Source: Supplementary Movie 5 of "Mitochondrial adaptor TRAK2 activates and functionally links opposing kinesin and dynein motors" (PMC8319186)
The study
TRAK proteins link mitochondria to two kinds of microtubule motor, kinesin-1 (plus-end-directed) and dynein-dynactin (minus-end-directed). The authors use single-molecule TIRF microscopy of cell extracts to ask how TRAK2 works with these motors.

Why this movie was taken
It follows individual TRAK2 particles along microtubules outside cells. Halo-tagged TRAK2 was expressed in COS-7 cells, labelled with the dye TMR (red), and the cell lysate, with its own motors, was flowed over surface-attached fluorescent microtubules (cyan). The text cites this movie for experiments with added HA-LIS1, a dynein regulator, but the movie's own description does not mention LIS1. Microtubule ends are not labelled in the frames shown. Methods give 4 frames per second for the TRAK2 channel and one frame per 10 s for microtubules; the printed clock (min:s) runs from 00:00 to 00:39. Scale bar 5 µm.

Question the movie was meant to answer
How does the position of a single TRAK2 particle along a microtubule change over time?

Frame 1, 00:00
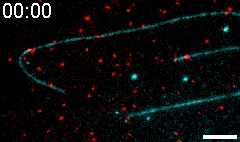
TRAK2 is the adaptor that normally couples mitochondria, through Miro on their outer membrane, to two opposing motors: kinesin-1, which walks toward microtubule plus ends, and dynein-dynactin, which walks toward minus ends. Here the organelle is gone. Halo-TRAK2 from COS-7 lysate meets bare microtubules fixed to the glass, bringing whatever lysate motors it has bound, and LIS1 may have been added to favour dynein. The motors are unlabelled, so only TRAK2's path can report their work: steady runs would imply an active motor, back-and-forth wandering would suggest diffusion along the lattice, and a reversal could mean a switch between opposing motors.

At the start, a minority of TRAK2 particles sit on microtubules. Several dot the long, hairpin-bent filament, including some at the bend, one on its short arm near the free end, and an elongated signal on the straight stretch that may be two neighbouring particles or one moving during the exposure. Others lie at or near the visible end of a second microtubule. Most particles lie off the filaments, probably adsorbed to the glass, and give a built-in reference for immobility. A single frame cannot separate walking from static binding, and without marked ends, direction alone will not identify the motor.

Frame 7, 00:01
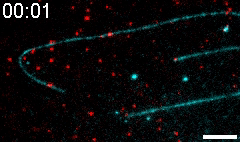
One TRAK2 particle on the long arm of the hairpin microtubule is now moving as a motor-driven complex would. It starts at the elongated signal noted earlier and advances about 1.6 µm away from the bend in roughly 1.5 s, near 1 µm/s. Its pace is uneven, with a near-pause midway, but it never clearly backs up, so active transport is more likely than diffusion, though the run is still short. Kinesin-1 and activated dynein can both reach about this speed in other work, so the motor remains unidentified.

Other TRAK2 particles behave differently. The one on the short arm barely shifts, perhaps held by an inactive motor or by direct lattice binding. Another appears on the long arm between the bend and the runner, then fades within about half a second, and the bright particle just inside the second microtubule's end is lost, probably through unbinding or bleaching. Many off-filament particles also come and go, so only the persistent ones serve as immobile references.

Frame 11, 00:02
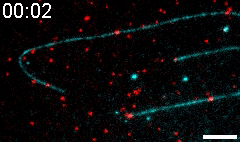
The motor carrying the hairpin runner stays engaged: TRAK2 advances another 1.1 µm or so away from the bend in about a second, with no backward step. It again creeps at first, then covers most of that distance in the last half-second, at roughly 1.5 µm/s. With about 2.7 µm now covered in one direction, diffusion becomes harder to defend. The slow phases could be brief motor pauses or obstacles on the lattice.

New TRAK2 complexes also bind from solution. A large, bright one arrives at the visible end of the long straight microtubule and stays there. It is probably several TRAK2 molecules together, held at the tip or on adjacent glass. Another lands some 12 µm along the same filament, too far away to have walked there from the end, and shifts about 0.3 µm away from that end by the next image. That is compatible with immediate transport, but one displacement cannot exclude diffusion. On the short arm, more TRAK2 signal appears about half a micrometre to the bend side of the resident particle, which keeps its own place. A second molecule probably bound beside it; neither is a run.

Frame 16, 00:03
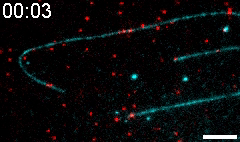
A second TRAK2 particle joins the hairpin runner, and both travel away from the bend. The leader covers about 1.9 µm in 1.25 s, roughly 1.5 µm/s, taking its likely total to about 4.6 µm. The follower appears near where the leader began this interval and moves about 0.8 µm, more slowly. It probably bound from solution, though two TRAK2 molecules separating, or a swap of identities while they were close, cannot be excluded. Sharing a lattice and a direction suggests the same class of motor drives both, while the speed gap shows they need not be coupled.

The TRAK2 on the short arm stays put, so filament contact alone does not produce transport. Another immobile TRAK2, about 2 µm ahead of the leader, flickers on and off at one site about 0.4 µm to the side of the long arm, so it is probably stuck to the glass and says little about lattice binding. The recent arrival on the long straight microtubule is gone within a frame, by unbinding or bleaching, leaving no support for transport there. The tip-bound cluster shifts only about 0.3 µm inward, which partial loss of its signal could explain.

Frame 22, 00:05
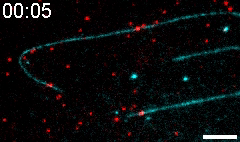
The TRAK2 cluster parked at the end of the long straight microtubule is now being transported. After a brief hold it advances about 1.5 µm inward, in near-equal steps at roughly 1.1 µm/s without backing up, while neighbouring off-filament particles stay put. This corrects my earlier reading: the cluster is attached to the microtubule, not adjacent glass, and its small inward shift was probably the start of this run. The wait fits a complex that binds first and has its motor engage later. Inward travel would mean kinesin-1 if this end is minus, or dynein if it is plus.

On the hairpin, the leader slows to about 0.8 µm/s and the follower closes the gap. They end as one bright, nearly stationary spot about 1 µm short of the immobile particle ahead. Probably both overlap there, perhaps stalled by a shared obstacle, though loss of one remains possible. The short-arm TRAK2 stays fixed, and another binds near the bend without moving.

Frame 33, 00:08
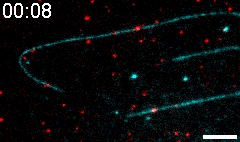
The motor carrying the TRAK2 cluster on the long straight microtubule stays engaged but changes pace. The cluster advances another 1.9 µm or so inward, nearly pausing midway and then resuming in the same direction, for an average of about 0.7 µm/s. Holding direction through a pause fits processive transport better than diffusion. A fainter TRAK2 particle binds about 3 µm ahead and moves roughly 1.3 µm the same way before stopping, so both probably use the same class of motor.

On the hairpin, a new bright TRAK2 lands far along the long arm and runs about 1.6 µm away from the bend in a second, without a pause, then is lost within a quarter-second, by detachment or bleaching. The merged TRAK2 spot nearer the bend stays stalled. Its immobile neighbour just ahead flickers off for part of this time, but a blinking dye would do the same, so its absence says nothing about what blocks the stalled complex. On the short arm, the TRAK2 nearer the free end is lost in one step, leaving the one bound beside it about 0.5 µm closer to the bend, and a third signal comes up next to that. The signal's centre moves toward the bend through this exchange, not through stepping.

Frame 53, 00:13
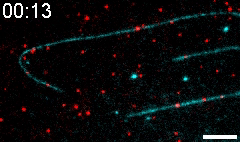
The motor complex carrying the TRAK2 cluster on the long straight microtubule remains processive, taking it another 3.6 µm or so inward in about 5 s. It alternates bursts near 1 µm/s with slower phases near 0.3–0.5 µm/s, yet never reverses, so the run now totals about 7 µm, very hard to explain by diffusion. The slowing could reflect brief motor pauses, lattice obstacles or drag from an attached opposing motor; none of these is visible. The fainter particle ahead is lost early, and two others later bind farther along, without a run yet that can be followed.

On the hairpin, the merged TRAK2 spot has now been stalled for roughly 8 s, so it is retained without productive stepping, perhaps by a stuck motor or direct lattice or glass attachment. The short-arm particle also holds. On the second microtubule, TRAK2 binds about 1.5 µm inside the visible end and keeps its place for nearly 5 s, dropping out only for single images, which looks like dye blinking. Near the end of that time a second TRAK2 lands closer to the tip and closes on it within half a second, then is lost; two displacements are too few to call transport.

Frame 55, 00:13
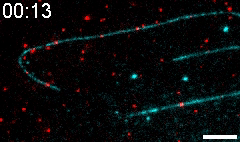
The motor complex carrying the TRAK2 cluster on the long straight microtubule keeps stepping inward, adding about 0.6 µm in half a second. It covers roughly 0.2 µm and then 0.4 µm in successive images, so it has probably left its slow phase and returned to about 1–1.5 µm/s. That argues against a lasting brake, such as permanent drag from an attached opposing motor.

Elsewhere TRAK2 mostly exchanges. The two particles ahead of the cluster vanish or fade to a trace, and the one near the second microtubule's end brightens, then is lost. The faint signal about 3 µm farther along is too distant for a motor to have reached in a quarter-second, so it is probably a separate molecule. A new particle binds the hairpin's long arm near the bend. The stalled hairpin spot dims without moving, perhaps through bleaching or loss of some TRAK2, and the short-arm particle still holds.

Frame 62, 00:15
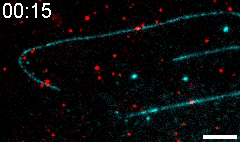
The motor complex on the long straight microtubule is still processive, taking the TRAK2 cluster another 1.5 µm or so inward in about 1.75 s. It creeps for the first half-second, then settles into similar forward displacements at about 0.9–1 µm/s, never clearly backing up. The run is now roughly 9 µm, so these slow phases interrupt stepping without switching direction. Multiple motors on one cluster could help it stay attached this long, but they are not visible here. About 4–5 µm ahead, a faint TRAK2 particle flickers at one site and is lost without moving.

On the hairpin, the stalled TRAK2 spot brightens again at the same place, so its earlier dimming was probably blinking or TRAK2 exchange rather than lasting bleaching or loss. It has now held for about 10 s. The particle newly bound near the bend disappears by the next image, too briefly to engage in transport. Two bright particles arrive beside the immobile short-arm TRAK2, but sit slightly off the lattice, perhaps on glass, and do not run.

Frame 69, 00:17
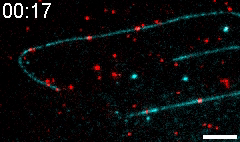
The motor complex on the long straight microtubule carries the TRAK2 cluster another 1.2 µm or so inward before it pauses again. It begins at about 0.6 µm/s, speeds up to roughly 1 µm/s, then barely moves for the last half-second. With no reversal over about 10 µm, a single direction of motor activity still dominates. Because the cluster stays attached and bright while it waits, this is a gap in stepping rather than release; a lattice obstacle or brief motor inactivity could cause it.

Fresh TRAK2 binds behind it near the starting end, too late to show whether it will follow. On the hairpin, a bright particle lands on the long arm between the bend and the stalled spot and shifts about 0.3 µm away from the bend in a quarter-second. That matches the earlier runners' direction and speed, but one displacement cannot exclude diffusion. The stalled spot, held for about 12 s, and the short-arm particle remain fixed.

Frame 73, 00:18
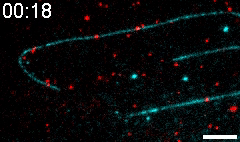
The motor complex under the TRAK2 cluster on the long straight microtubule has resumed stepping, so the pause was temporary and did not end in release or a switch of direction. The cluster restarts at about 0.7 µm/s, speeds up to roughly 1.3 µm/s, and gains about 1 µm in a second, for a total near 12 µm. Restarting the same way suggests that the same class of motor stayed bound or promptly re-engaged.

On the hairpin, the newly landed particle has become a real runner: TRAK2 moves another 1.1 µm away from the bend in similar forward displacements. This steady pace, with its earlier shift, now favours transport over diffusion and repeats the first runners' direction. The stalled spot about 6 µm ahead has not moved in some 13 s, so it may test whether a moving complex can pass. TRAK2 bound behind the cluster is lost within a quarter-second, before it could follow.

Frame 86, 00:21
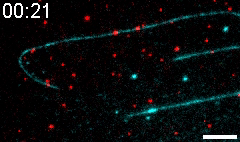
The TRAK2 cluster's long transport on the straight microtubule has ended: after about 12 µm it vanishes within half a second of its last burst. Loss of a whole bright cluster partway along the lattice points to detachment rather than bleaching of several dyes, though this cannot be proven. A faint signal later appears about 4.7 µm farther along, but nothing connects the two.

On the hairpin, the motor carrying the newer runner stays engaged. TRAK2 advances about 2 µm in the first 1.5 s, near 1.3 µm/s, then slows to roughly 0.5 µm/s without reversing, bringing its run to about 4.2 µm. It stays bright while slowing, so the motor complex probably steps less often rather than letting go. The stalled spot is still about 3.4 µm ahead, too far for direct contact to explain the slowing. That spot, held for some 16 s, and the short-arm TRAK2 remain fixed. Fresh TRAK2 binds about 0.9 µm beyond the stalled spot, holds for about 2 s and is lost without running.

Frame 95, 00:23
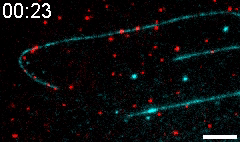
The motor complex on the hairpin runner stays attached but works slowly and intermittently. TRAK2 advances only about 1 µm away from the bend in some 2 s, averaging below 0.5 µm/s. It creeps about 0.3 µm in the first second, shifts about 0.5 µm forward within a quarter-second, then almost stops, with no clear step back, bringing the run to about 5.2 µm. Retained direction and a bright signal point to gaps in stepping rather than release or diffusion. It halts about 2.3 µm short of the stalled spot, so that spot still cannot be the cause; a lattice obstacle or a weakly engaged motor could be. The stalled TRAK2 has now held for some 18 s.

New TRAK2 keeps binding: one lands beside the particle near the bend and stays there. Another appears near the short arm's free end and shifts about 0.4 µm farther toward it, opposite to the runners' direction along this lattice. One displacement cannot distinguish an opposing motor from diffusion or another arrival. No new run follows on the long straight microtubule.

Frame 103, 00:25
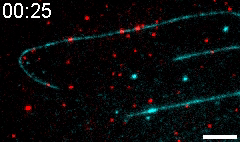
A new motor complex begins carrying TRAK2 along the hairpin's long arm. A bright particle appears about 4.5 µm past the one near the bend, then advances about 1.2 µm away from the bend in a second. It keeps close to 1.2 µm/s with no pause or reversal. This repeats the earlier runners' direction and speed, so the same class of motor probably drives all of them. TRAK2 bound briefly at the bend just beforehand, but too far away to be the same particle.

About 8 µm ahead, the previous runner has now stopped completely for some 3 s. It remains bright, so it is retained without productive stepping, still short of the stalled spot. That spot holds at about 20 s, and the faint signal roughly 0.8 µm beyond it flickers on again at the site beside the lattice where TRAK2 has blinked before, so it need not be a new arrival or a separation.

The particle near the short arm's free end is lost almost immediately, leaving no support for opposite-direction transport. The TRAK2 that landed beside the near-bend particle is also lost, while the short-arm particle stays fixed.

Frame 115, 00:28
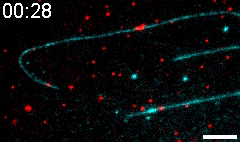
The motor complex on the halted hairpin runner starts stepping again after nearly 4 s, in its original direction, so it stayed bound and able to work. TRAK2 then keeps to about 1.3 µm/s, covering some 2.3 µm to bring its run to roughly 7.5 µm and reaching the spot stalled for about 23 s. The signals merge, then extend about 0.7 µm beyond within half a second, matching the runner's pace. It probably passed, perhaps on neighbouring protofilaments, but TRAK2 was already near that farther site, so brightening there is not proof.

The newest runner advances another 0.8 µm, then is lost by detachment or bleaching. On the long straight microtubule, fresh TRAK2 binds about 3.7 µm inside the visible end, creeps about 0.4 µm in a second, then travels about 1 µm inward in the next second. This repeats the cluster's slow start and direction, supporting delayed motor engagement, but it did not load at the end. Another TRAK2 holds still at the hairpin's free end for about 2 s and is lost.

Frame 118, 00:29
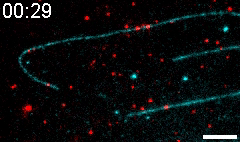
The motor complex at the hairpin's stalled site now carries TRAK2 clear of it, strengthening my reading that the runner passed. The leading particle draws out to about 1.5 µm beyond the stalled spot at roughly 1 µm/s, while the stalled spot keeps its place and brightness. A faint TRAK2 signal remains between them, near the farther site that was already occupied, so the leader is probably the runner, now about 9 µm into its run. An exchange of identities, with a resident particle setting off as the runner stopped, remains possible.

On the long straight microtubule, the motor behind the newer runner stays engaged: TRAK2 gains another 0.75 µm inward in 0.75 s without a pause or reversal. Its run of about 2.2 µm repeats the cluster's direction and speed, again favouring transport over diffusion. Another TRAK2 binds the hairpin near the bend and holds for about half a second, while the short-arm particle stays fixed.

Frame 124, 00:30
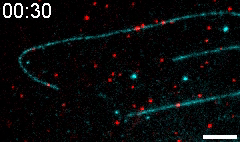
The motor complex carrying the lead TRAK2 on the hairpin is now clearly separated from the stalled site, advancing another 2.3 µm or so in 1.5 s. It holds about 1.5 µm/s without a pause or reversal, as fast as the early runners, so its earlier slowing left no lasting impairment. If it is the same runner, its path now totals about 11 µm. TRAK2 remains at the stalled site with unchanged brightness, but the leader is about 30% dimmer than the runner that arrived. Passage with loss or bleaching of some TRAK2 would explain this, and so would an exchange, so brightness does not settle identity. A faint TRAK2 sits on the lattice about 1.2 µm ahead.

On the long straight microtubule, the newer runner gains about 1.75 µm inward, for a run near 4 µm. Its stepping is uneven, with a near-pause and then a larger forward displacement, but it never backs up.

The short-arm TRAK2 disappears for one image and returns at the same place, so it probably blinked rather than unbound, though prompt rebinding is possible. TRAK2 near the bend brightens briefly, then mostly fades without running.

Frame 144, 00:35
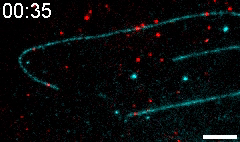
The motor complex on the lead hairpin runner shows that TRAK2 can be carried very far: it moves another 6.5 µm or so away from the bend at a steady 1.3 µm/s, with no pause or reversal. If its identity held at the stalled site, its run is now about 18 µm. It also moves through the position of the faint TRAK2 that lay ahead. The stalled spot stays behind, now held for some 30 s, with the blinking signal still beside it.

A second bright particle, probably several TRAK2 molecules, lands on the long arm past the bend and runs about 3.3 µm the same way at roughly 1.4 µm/s, then is lost within a quarter-second. On the straight microtubule, the runner gains about 3 µm inward near 1.2 µm/s, almost stops for about 1.3 s, then disappears after some 7 µm. Both losses could be detachment or bleaching. New TRAK2 binds about half a micrometre inside that filament's visible end and moves inward at once, about 0.7 µm in half a second, so a wait is not needed before transport, if this short displacement is a run.

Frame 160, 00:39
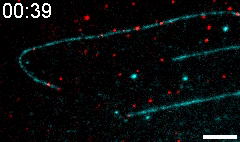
The motor complex on the lead hairpin runner is still engaged when the movie ends, carrying TRAK2 another 4.5 µm or so away from the bend in similar forward displacements near 1.2 µm/s. It neither pauses nor reverses, so if identity held at the stalled site, the whole path exceeds 22 µm. Such persistence fits active transport, probably by several motors or a very stable complex. Kinesin-1 and activated dynein remain possible because microtubule polarity is unknown.

At the stalled site, the main TRAK2 spot has held for about 34 s, while the signal beside it flickers off again. Beyond that site, faint TRAK2 may run about 1.3 µm away from the bend before disappearing.

On the straight microtubule, the TRAK2 that set off near the visible end advances once more, for about 1.3 µm inward in 0.75 s, then is lost in the next image. Its four positions move steadily forward, so this was probably a brief run cut short by detachment or bleaching. New signals at that end, along the hairpin's long arm and at its free end arrive too late to judge. The short-arm particle stays fixed, so binding and productive transport remain separable to the end.

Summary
TRAK2 normally couples mitochondria to kinesin-1 and dynein-dynactin. Here, without the organelle, TRAK2 and unlabelled lysate motors bind fixed microtubules, and some complexes become processive. From 00:00 to 00:05, TRAK2 runs along the hairpin microtubule away from its bend at about 1–1.5 µm/s, then stalls. On the long straight microtubule, a TRAK2 cluster holds at the visible end, starts moving around 00:03–00:05, and travels inward about 12 µm, with pauses, before vanishing near 00:18. A hairpin runner lands near 00:17, stops for nearly 4 s around 00:22–00:26, restarts, and reaches the stalled TRAK2 at 00:28. A leader, probably the same particle, then moves about 15 µm beyond that site by 00:39. From about 00:26 to 00:35, another TRAK2 runs about 7 µm inward on the straight microtubule. Shorter runs of 1–3 µm go the same way on both filaments. Other TRAK2 only binds, as on the hairpin's short arm throughout, so lattice binding alone does not produce transport.

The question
A mobile TRAK2 particle's position changes mainly in one direction, by long runs at about 1–1.5 µm/s, interrupted by slow phases and pauses, and ending when its signal is lost. The straight-filament cluster shows this at 00:08 and 00:17; the hairpin runner shows it at 00:17, 00:28 and, probably, 00:39. Other particles hardly move. The authors describe this movie as showing one TRAK2 particle that reverses direction while moving processively. I could not find that event: every followable run on the visible filaments kept its direction, and backward shifts were no more than about 0.4 µm, as expected from overlapping spots. So the pictures answer how position changes over time, apart from identity at the stalled site, but do not let me confirm a switch. They cannot say which motor acts, because polarity is unmarked, nor whether LIS1 changed behaviour, because there is no comparison.

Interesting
First, TRAK2 probably passes a stalled TRAK2 spot around 00:28–00:30. Motors may use neighbouring protofilaments to bypass a bound complex; the related adaptor TRAK1 helps kinesin-1 get past static obstacles [PMC7305210]. Confidence is moderate at best: the leader leaves about 30% dimmer than the runner that arrived, and an exchange of identities is possible. Two-colour TRAK2 and faster imaging would test it.

Second, every sustained run on a given filament goes one way, although TRAK2 can recruit opposing motors. With purified proteins, TRAK carrying both motors moves only toward the plus end, whereas TRAK moved by dynein-dynactin carries no kinesin [PMC10011603], so one motor class may dominate a whole complex. The authors' other movies include a plus-end TRAK2 run at about 1.3 µm/s, close to these speeds, and a minus-end run with HA-LIS1 at about 4 µm/s; one run of each is only a hint. Polarity-marked microtubules, labelled motors and depletion of kinesin-1 or dynein, with and without LIS1, would separate these.

Third, two straight-filament runs start slowly after binding, one at the visible end and one about 3.7 µm inside it, while a brief run near the end starts at once. Delayed motor activation could explain the slow starts without special loading at the end, although dynactin can start dynein runs preferentially from plus ends in other work [PMC5686545]. Confidence is low with so few cases. Measuring landing sites and waiting times on polarity-marked microtubules, with labelled dynactin, would test it.

